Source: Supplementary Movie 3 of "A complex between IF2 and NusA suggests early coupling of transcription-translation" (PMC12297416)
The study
The authors follow single molecules of the initiation factors and the initiator tRNA in living, growing Escherichia coli, to measure how they move and bind in the cell.

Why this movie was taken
It is example raw data for IF2γ, the shortest form of initiation factor 2. Wild-type cells (MG1655) make a few copies of HaloTag-IF2γ from a plasmid, labelled with the dye JFX549, and grow into a mini-colony on agarose at 37 °C. Top: fluorescence (546 nm laser, 3 ms flash per 5 ms exposure). Middle: phase contrast of the same cells, used to find cell outlines. Bottom: fluorescence with cell outlines (yellow) and computed tracks, coloured by a two-state motion model: cyan, slow diffusion; magenta, fast diffusion. Tracks are built only once a cell has no more than one detected spot. The meaning of the small circles is not stated for this movie. 262 frames, about 1.3 s if all 5 ms frames are kept (not confirmed). No clock or scale bar is visible in the frames supplied.

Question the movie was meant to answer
How do single IF2γ molecules move inside living cells, and does the motion of one molecule change over time?

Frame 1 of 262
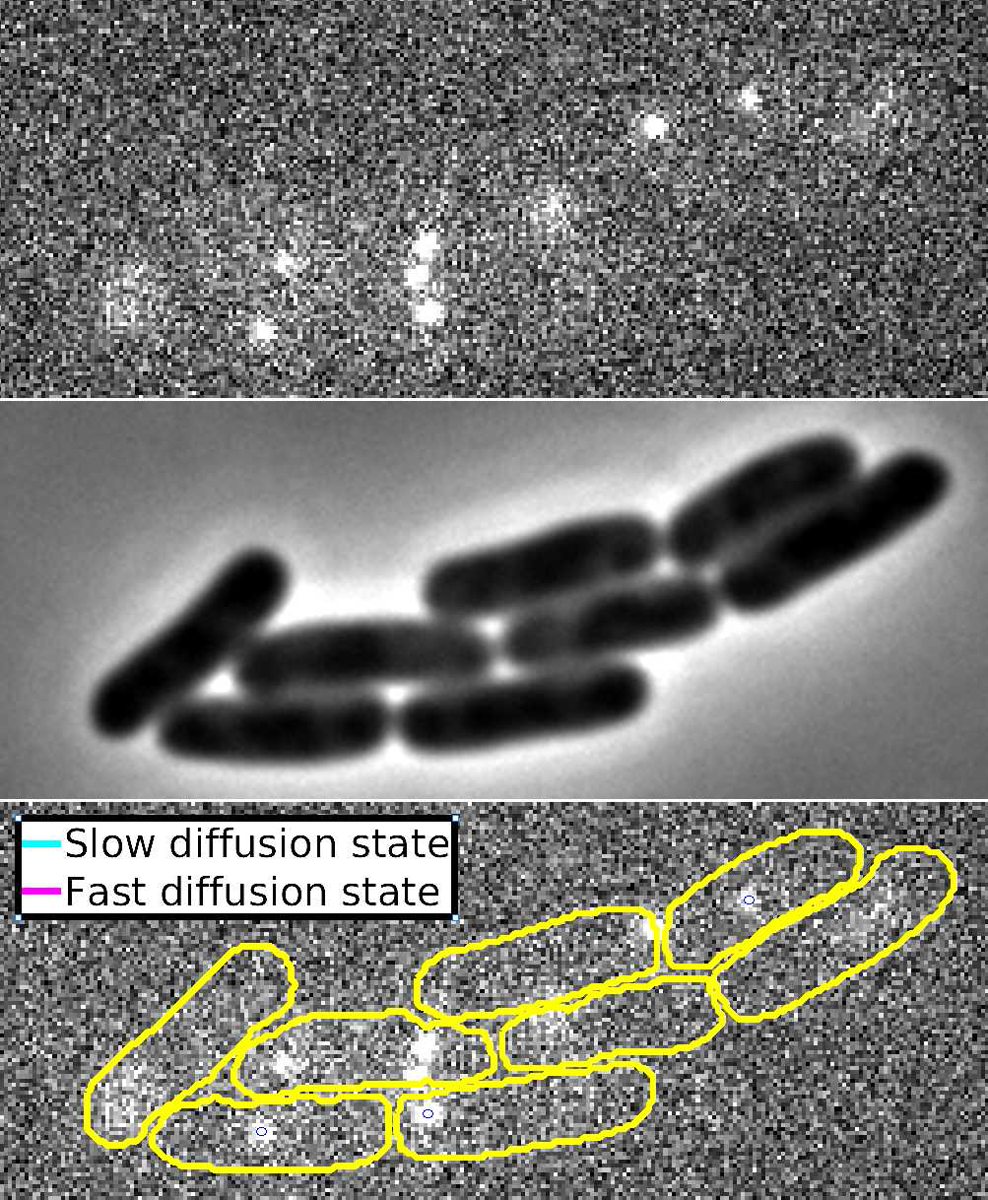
These are eight rod-shaped *E. coli* cells in a growing mini-colony, still making protein, with a few dye-labelled IF2γ molecules among many unlabelled factors. IF2 is a GTPase that works on the small (30S) ribosomal subunit: it helps hold the initiator tRNA at the start codon and promotes joining of the 50S subunit, and GTP hydrolysis then helps it leave. IF2γ, made from an internal start site of the same gene, lacks part of the N-terminal region but keeps the GTPase core. A free factor should diffuse quickly, whereas one bound to a 30S subunit, and perhaps through it to mRNA, should slow sharply. The experiment asks whether single molecules switch between such states.

At this first instant, several molecules form compact spots. That does not mean they are bound: even free tRNA, at about 8 µm²/s in *E. coli* [PMC5314786], would cover only about a fifth of a cell width in a 3 ms flash. Three other cells hold only haze. In the leftmost cell it is broader than the cell itself, so that molecule is mainly out of focus. Binding has to be judged from movement between frames.

One cell carries three spots, too many for tracking until some dyes bleach. Three cells with a single spot each carry a small circle, and no molecule has a track yet.

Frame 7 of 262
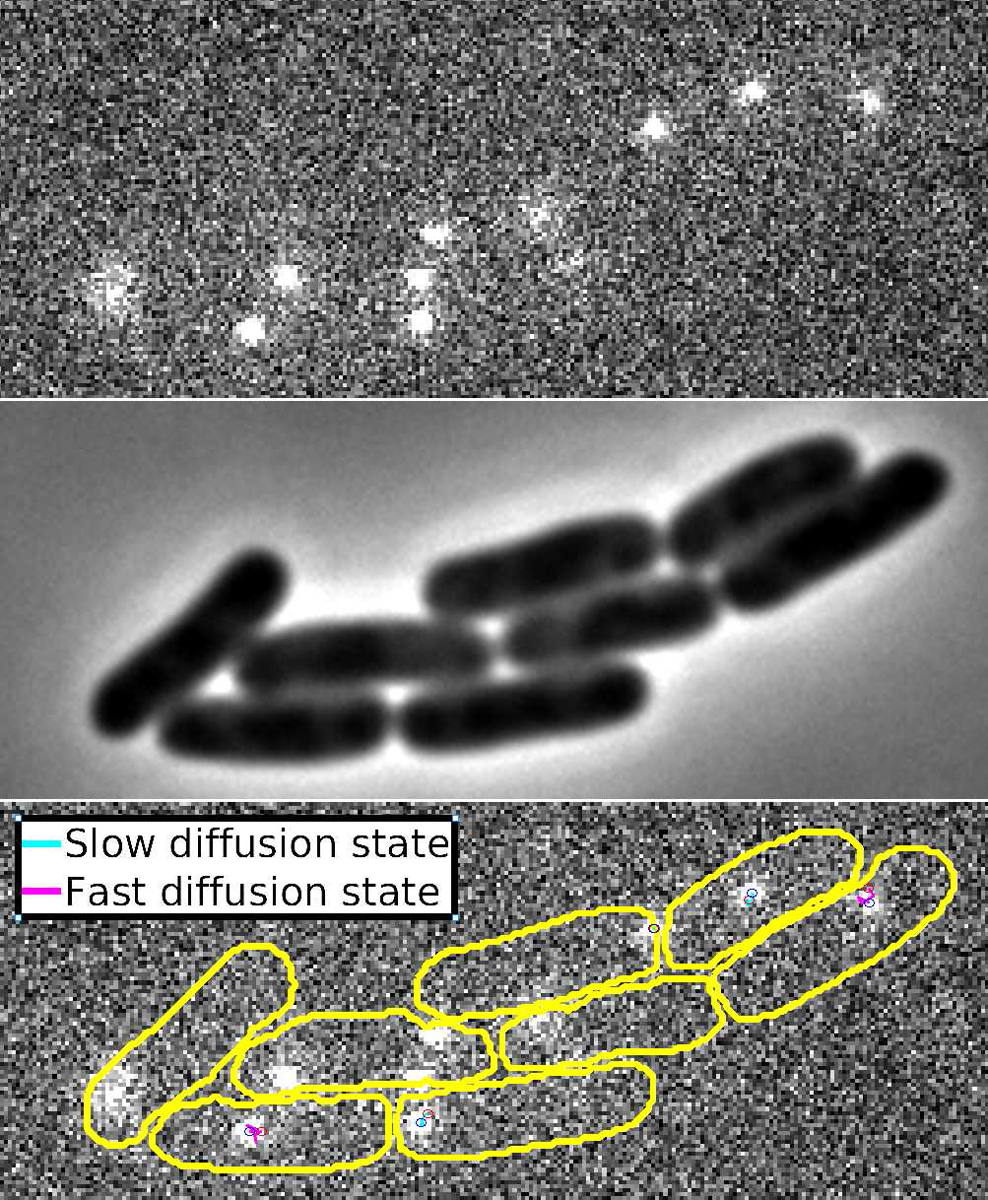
IF2γ molecules are already behaving differently from one another over these six steps, about 30 ms if no frames were dropped. In the rightmost cell, a hazy molecule came into focus by the third frame and stayed in the same region. The model labels its short track fast, as it does that of the wandering molecule in the lower left cell. Both stay within a fraction of a cell width, so these few steps do not establish free diffusion.

The molecule near the end of the lower right cell barely moves and has a slow segment, consistent with binding to something large. Another stays put at a cell pole.

The three-spot cell remains untracked, but one of its molecules blurs and sharpens again a short way off while its neighbour holds still. The shift shows that it is the more mobile of the two; the blur itself says more about its depth in the cell than about its speed, because a molecule cannot smear that far in a 3 ms flash.

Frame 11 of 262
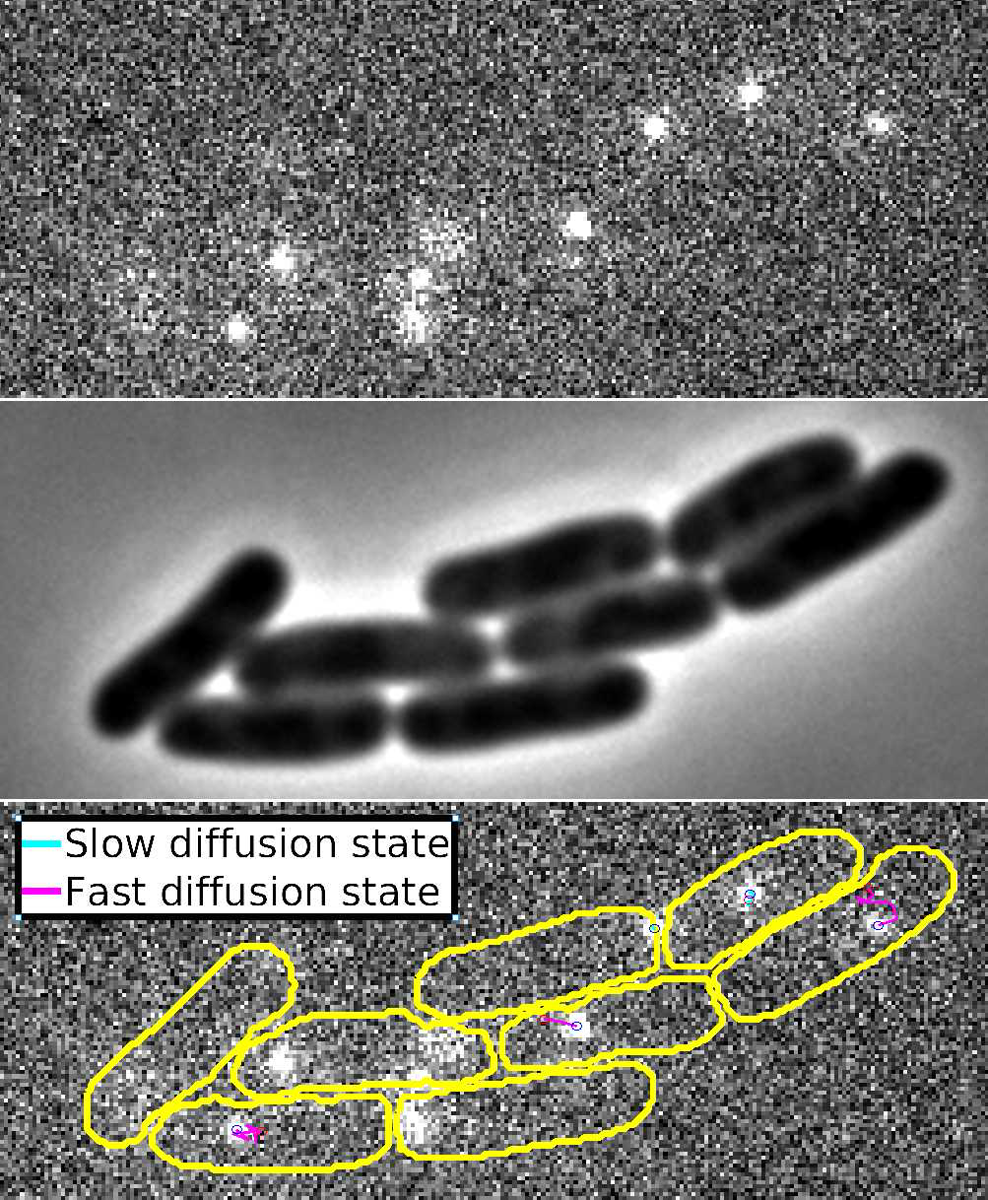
IF2γ molecules now separate more clearly into mobile and nearly fixed ones over about 20 ms. In the rightmost cell the molecule curves across about 40% of the cell width and its track stays fast, so it is mobile rather than bound. In the central cell to its lower left, haze condensed into a spot that then moved along the cell, also labelled fast; a faint second signal nearby makes its identity slightly uncertain.

By contrast, the molecule in the upper right cell hardly moves and keeps its slow label, and the one at the neighbouring cell's pole also stays put. Such confinement fits attachment to a 30S subunit, but motion alone cannot name the partner.

In the lower right cell the slow molecule blurs and its track disappears. It may have been released, but defocus or a missed detection is equally possible. In the three-spot cell, one molecule blurs, probably by leaving the focal plane, while a close neighbour stays sharp and fixed, so the two probably differ in mobility even within the same cytoplasm.

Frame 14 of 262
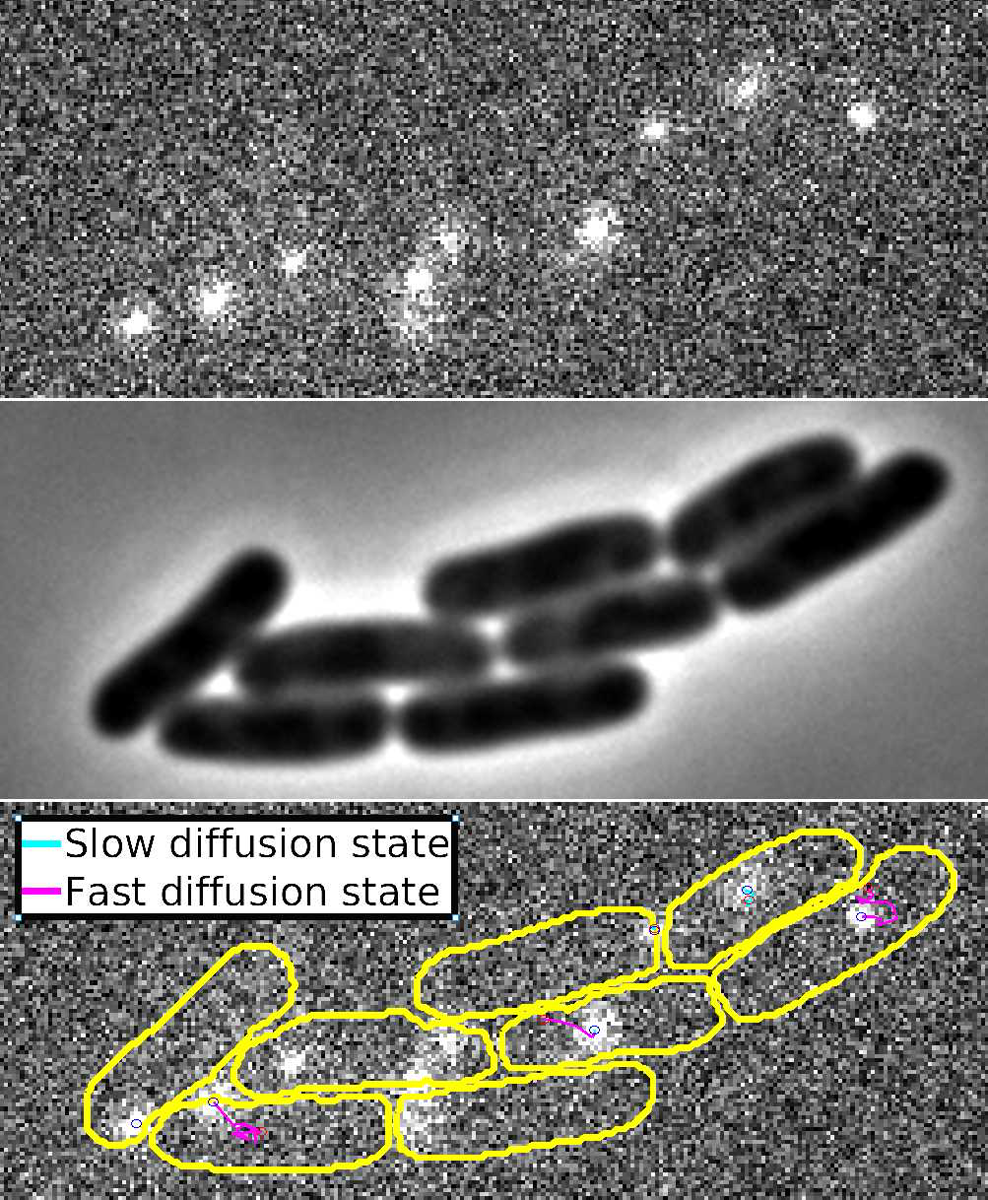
IF2γ molecules show that mobility can look different from one few-millisecond step to the next. In the lower left cell, the molecule jitters in one small region, then takes a much longer step to the cell edge. Its track stays fast throughout, so the earlier lingering was probably chance diffusion in crowded cytoplasm, although a contact too brief for the model to resolve is possible. The rightmost cell's molecule turns back toward where its track began, as expected of random diffusion rather than directed transport.

In the leftmost cell, the persistent haze sharpens into a detectable spot near a pole. Because the haze was broader than the cell, this molecule has mainly moved into focus, and its sharpening is not evidence of slowing or binding. Conversely, the slow molecule in the upper right cell blurs and elongates while keeping its slow label, so release is not established.

The untracked molecule in the lower right cell briefly resharpened in the same place before blurring again, which weakens my suggestion of release.

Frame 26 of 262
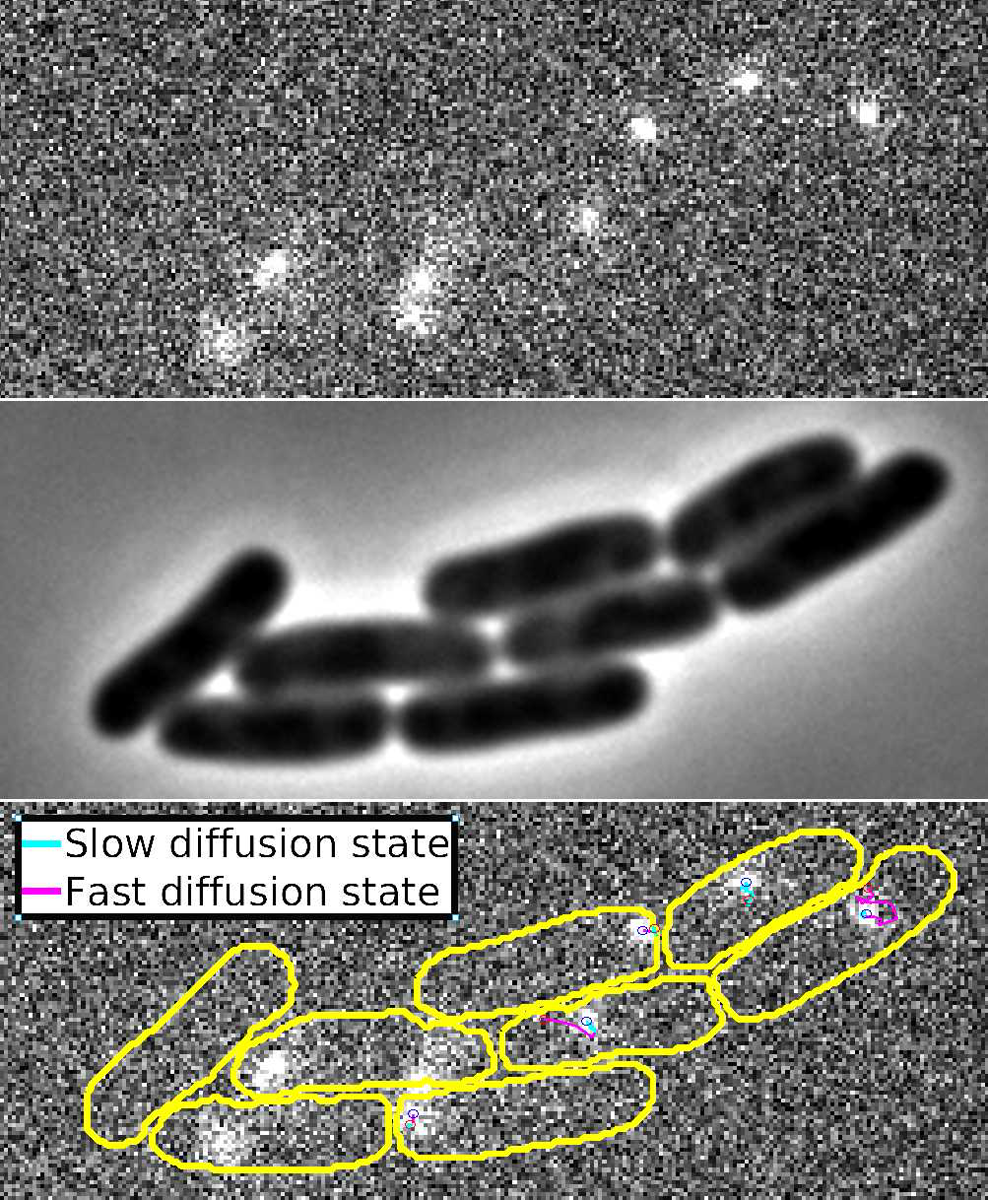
Single IF2γ molecules now appear to switch from fast to slow within their own tracks, the behaviour the movie was made to look for. In the central cell, the molecule that had run along the cell stops and jitters in place for much of the last 60 ms, and its fast track gains a slow segment. The rightmost cell's molecule likewise stays near where it turned back, ending with a short slow stretch. Both probably bound something large, such as a 30S subunit, though motion cannot identify the partner.

The pole molecule does the reverse: held at the pole and labelled slow until now, it shifts inward in the last frame with a segment labelled fast. One small step is too little to call release. The upper right molecule resharpens and stays slow, arguing against release. The lower right one reappears near its old site, so it had not bleached.

In the lower left cell, the molecule loses its track and alternates between haze and spot, first staying near one place for about 40 ms, then hopping. The blur probably reflects movement out of focus, so only the hops show mobility. The leftmost spot vanishes and leaves no clear haze, so its dye probably bleached.

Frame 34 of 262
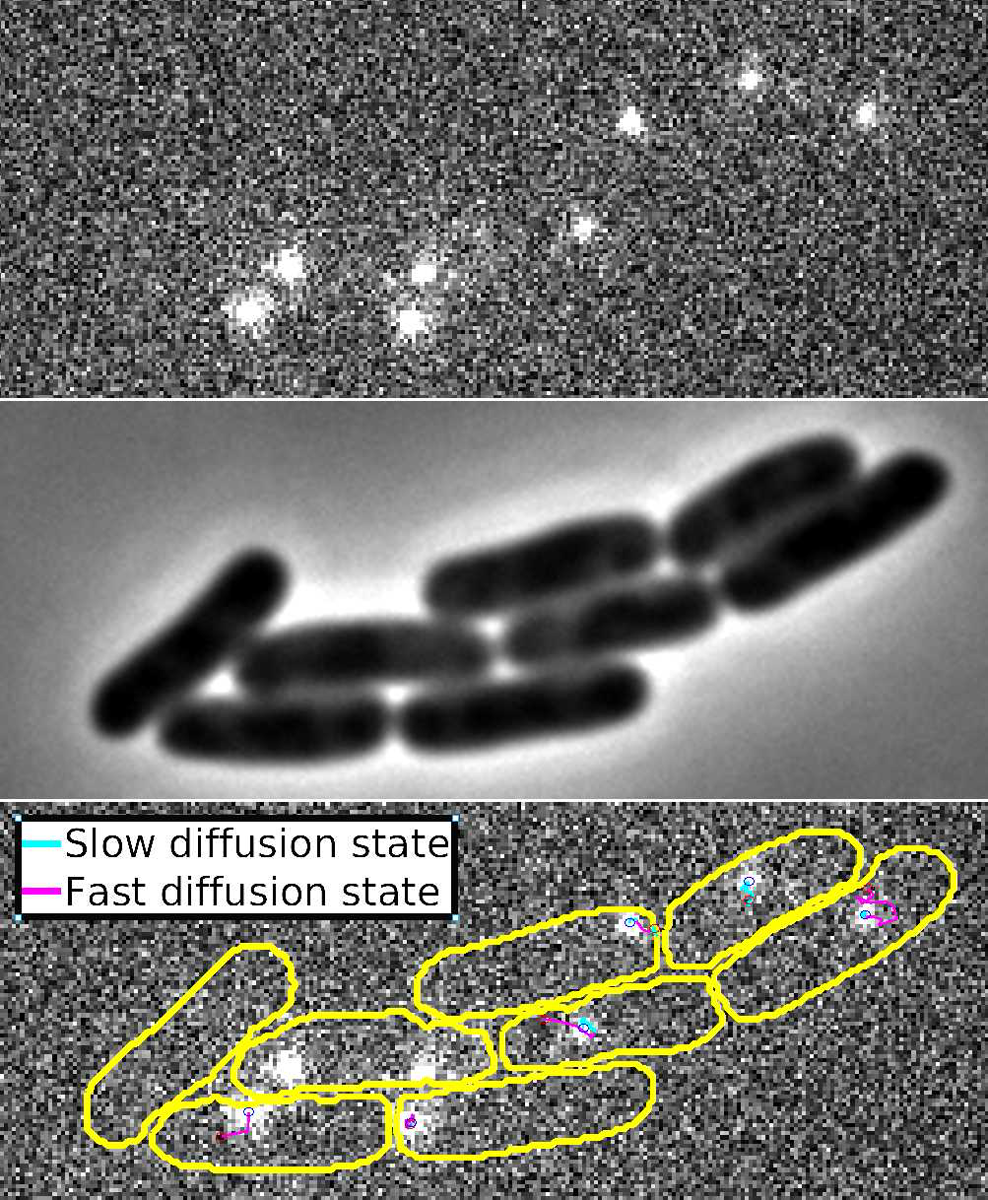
Three IF2γ molecules, in the upper right, rightmost and central cells, remain almost fixed for another 40 ms or so and stay in the slow state. This strengthens the case that the last two really switched from fast to slow, because a free factor would be unlikely to linger by chance for about 100 ms. The upper right molecule has been slow for longer still, which suggests stable attachment, perhaps to a 30S initiation complex.

In the three-spot cell, one molecule stays compact, then spreads into broad haze for about four frames before sharpening nearby. The haze is too broad for a 3 ms motion smear and hardly changes place, so the molecule probably left the focal plane briefly. Its neighbour at the other end stays fixed, and a third molecule condenses beside that neighbour for a few frames, then blurs again.

The lower left molecule is tracked again, taking long fast steps across the cell. The pole molecule creeps inward, labelled fast. The lower right one is also labelled fast despite staying compact in a tiny area, so that label alone does not establish free diffusion.

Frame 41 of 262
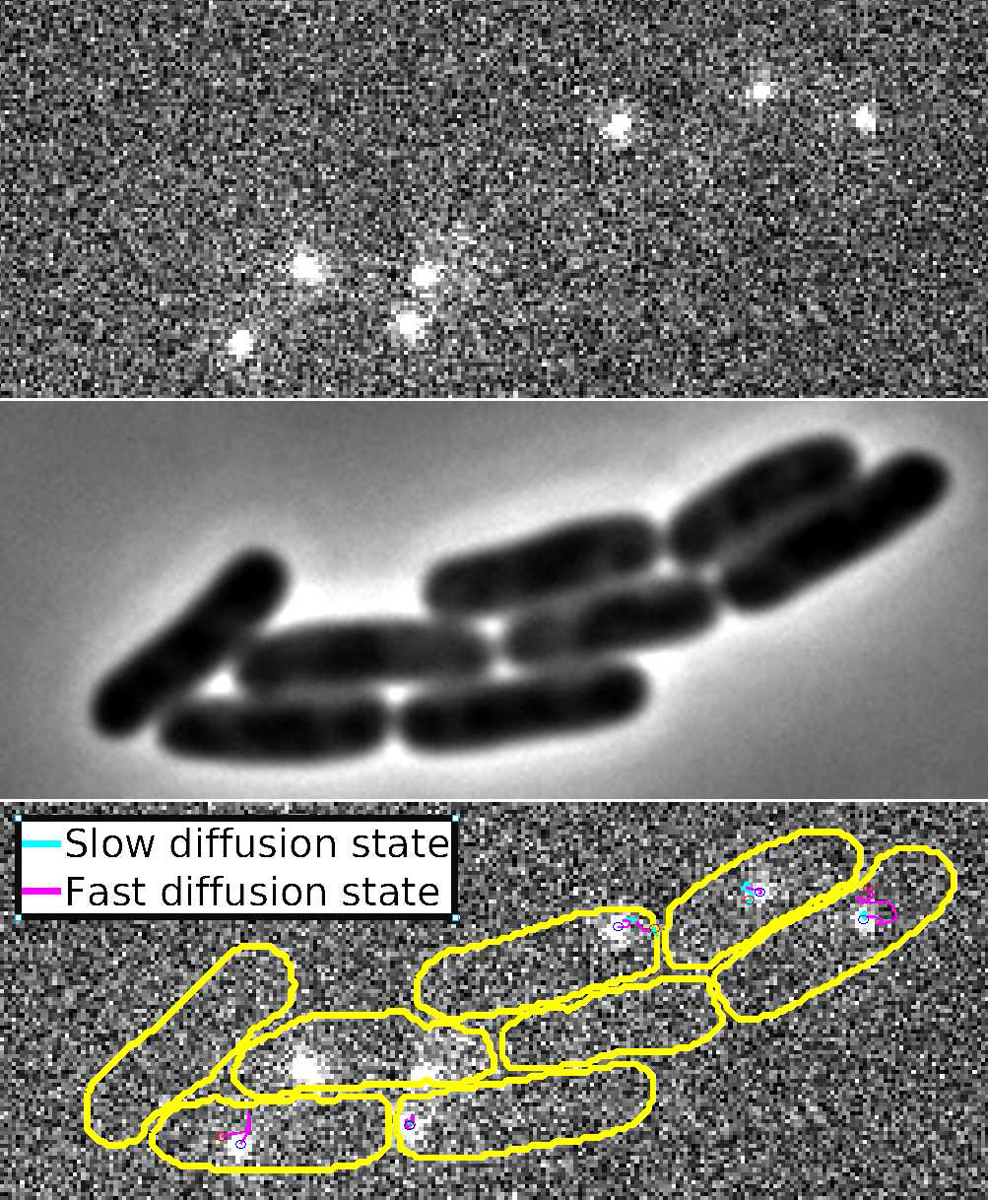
IF2γ molecules now show the other half of the exchange: some that had lingered become mobile or are lost from view. In the upper right cell, the long-slow molecule blurs intermittently and shifts away from its site, and its track ends in the fast state. This is probably release from a large partner, although the displacement is still small and defocus could contribute. The rightmost molecule remains nearly fixed.

The central cell's molecule stays put until it vanishes in one step, taking its track with it. Its dye probably bleached; release into motion too fast to detect is possible.

In the three-spot cell, one molecule again spreads into haze for about three frames, then sharpens near its old place. Haze persists beside the fixed neighbour, probably a third, mobile molecule. The lower left molecule also smears, then reappears compact and lingers while still labelled fast. The pole molecule's track, now including a slow stretch, continues inward, so it may have paused only briefly.

